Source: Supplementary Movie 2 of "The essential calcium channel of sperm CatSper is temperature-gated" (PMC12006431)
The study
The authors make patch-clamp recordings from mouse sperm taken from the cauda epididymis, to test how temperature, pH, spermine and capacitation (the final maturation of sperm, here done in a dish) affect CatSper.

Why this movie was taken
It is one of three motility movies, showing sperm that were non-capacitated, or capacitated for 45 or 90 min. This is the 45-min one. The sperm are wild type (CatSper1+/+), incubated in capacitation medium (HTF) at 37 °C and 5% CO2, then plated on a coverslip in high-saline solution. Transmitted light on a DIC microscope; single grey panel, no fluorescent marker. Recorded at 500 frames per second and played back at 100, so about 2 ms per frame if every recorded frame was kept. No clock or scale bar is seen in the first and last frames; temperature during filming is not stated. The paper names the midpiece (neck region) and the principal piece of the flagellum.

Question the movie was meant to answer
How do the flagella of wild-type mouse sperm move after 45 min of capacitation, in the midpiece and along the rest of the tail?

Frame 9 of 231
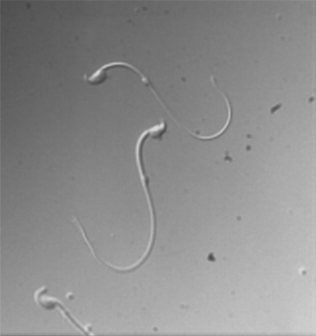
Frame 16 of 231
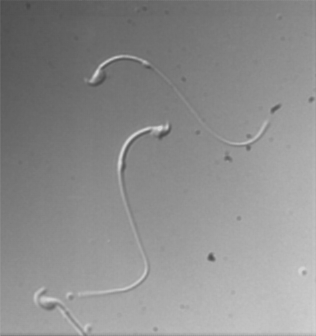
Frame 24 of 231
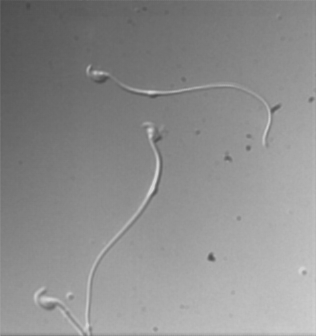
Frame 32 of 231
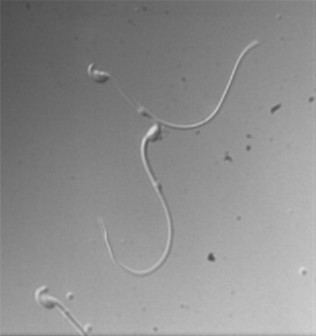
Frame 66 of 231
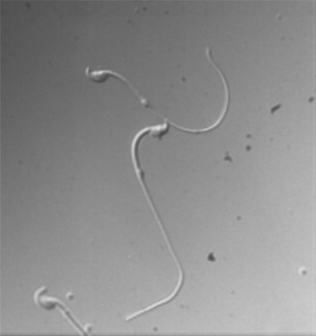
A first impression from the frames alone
The favoured bend direction swaps across the midpiece/principal-piece junction. Seen: in both cells the midpiece's strong arch bends away from the hook (frames 14-16, 73, 139, 165, 198). It travels into the principal piece but reaches the tip broad. The hook-side bend is weak in the midpiece (24, 53, 86, 152), then deepens into the principal piece's U (7, 32, 86, 113, 158). So one bend loses dominance and the other gains it along the same tail. Known: CatSper lies in the principal-piece membrane, and the midpiece has a mitochondrial sheath in place of a fibrous sheath. Inference: a side-specific calcium effect on dynein in the principal piece, or a step in stiffness at the junction, could swap the bias. A uniform static curvature added to a symmetric wave would not give opposite biases. With two tethered cells, boundary distortion remains possible.

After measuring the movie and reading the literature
Sperm tail base and tail favour opposite bends
In two anchored mouse sperm, the first part of the tail curves on average away from the head's hook and the rest toward it, a pattern already published for anchored mouse sperm.

Three tests that the interpretation needs cannot be run: no free-swimming, CatSper-null or calcium-imaged sperm are among these movies. The one non-capacitated cell, in Movie 1, does not show the midpiece bias.

A mouse sperm has a hooked head, so each tail bend can be named as toward the hook or away from it. The first reader saw that in two 45-minute capacitated sperm the midpiece favours bends away from the hook and the principal piece favours bends toward it, and placed the swap at their junction.

The opposite bias is real in these cells. I traced both tails and averaged over beats. In 2 of 2 cells and 16 of 16 beats, the midpiece turned away from the hook (means 22 and 32 degrees) and each stretch of the principal piece turned toward it; a measure without curvature smoothing agrees in every beat. The cells lie on opposite faces, so the sign follows the hook and not the image.

The location is not as described. The bias lies in the head-side half of the midpiece. Over its last 15 pixels the mean is near zero, with 3 of 7 and 3 of 9 beats negative, while the junction swelling lies at 51-60 pixels. The midpiece bias therefore fades before the junction and the opposite bias grows along the principal piece. Single frames vary: 60% and 71% have a net anti-hook midpiece. Near the upper cell's tip the two bends are about equal.

The pattern repeats clearly in 0 of 2 other movies. Movie 1's cell has a near-neutral midpiece and a weak hook-side principal piece. Movie 3 is blurred, with one averaged beat.

The source paper notes asymmetric beating and a profound midpiece bend, and prints stills of this scene; the parts I examined give no bend direction. The nearest known result is Nandagiri and colleagues, who report the same two-sign mean shape in tethered mouse sperm, with no capacitation step stated in the passages read. All that is left as new is its presence in two capacitated cells.

The best reading is a mean shape of the tethered tail carrying a travelling wave. Because the midpiece part is strongest beside the attached head, the tether may contribute. Calcium or stiffness as a cause is untested, and a bias that ends before the junction does not favour either. This is a confirmed bias with a misplaced boundary, already known.

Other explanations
1. Attachment of the head (boundary effect) making the proximal midpiece bias: 0.35 as a contributor. For: the bias is largest at 9-15 px and gone by 39-54 px. Against: same side relative to the hook in both cells; it does not explain a principal-piece bias present in every beat. Needs free-swimming cells; none in these movies.
2. CatSper calcium on one side of the principal piece as the cause: 0.1. For: CatSper is in the principal piece (established knowledge); the one non-capacitated cell shows smaller principal-piece turning (+17 deg over 51-180 px). Against: published cells show the signs in HEPES-buffered TYH without a stated capacitation step, and the anti-hook bias ends before the junction. Needs CatSper-null or calcium imaging; neither available.
3. Stiffness step at the junction: 0.1 as a contributor. Against: change is gradual and not at the junction; a stiffness step alone does not choose a side (inference). Not measured.
4. Tracing or DIC artefact: under 0.03. Overlays fit, a smoothing-free chord measure agrees, handedness in the image is mirrored between cells.
5. Out-of-plane tilt or rotation of the lower cell: may change sizes; cannot be excluded in a single-plane movie.

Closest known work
PMC8159377 (passages opened; Nandagiri et al., eLife 2021), nearest: time-averaged shape of tethered mouse sperm 'concave in the anti-hook direction in the mid-piece and concave in the pro-hook direction in the principal piece'; bias 'not uniform across the flagellum'; one Crisp2-null outlier anti-hook throughout. Same: species, head tethering, both signs and places. Differs: HEPES-buffered TYH with no stated capacitation step, wild type and Crisp2-null; here 45-min capacitated cells in HS. Left as new: only that two 45-min capacitated cells also show it.
PMC4354980 (passages opened): free mouse sperm, time-averaged shear angle as asymmetry; no two-sign pattern in passages read.
PMC6357160 (passages opened): curvature analysis of one head-tethered mouse sperm; symmetric envelope.
PMC5680276 (abstract only): mean curvature and second harmonic in human sperm.

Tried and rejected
First tracing let the upper tail jump onto the lower cell; fixed by masking. First Movie 1 trace was kinked; retraced with a spatial high-pass, still a little off the tail in some frames. A sign step at the junction was rejected: the distal midpiece is near neutral. Second-harmonic asymmetry exists (about 0.015 per px near the upper tip) but the bias is already in the time average. Not possible here: free-swimming cells, CatSper-null cells, calcium imaging, a stiffness measure.

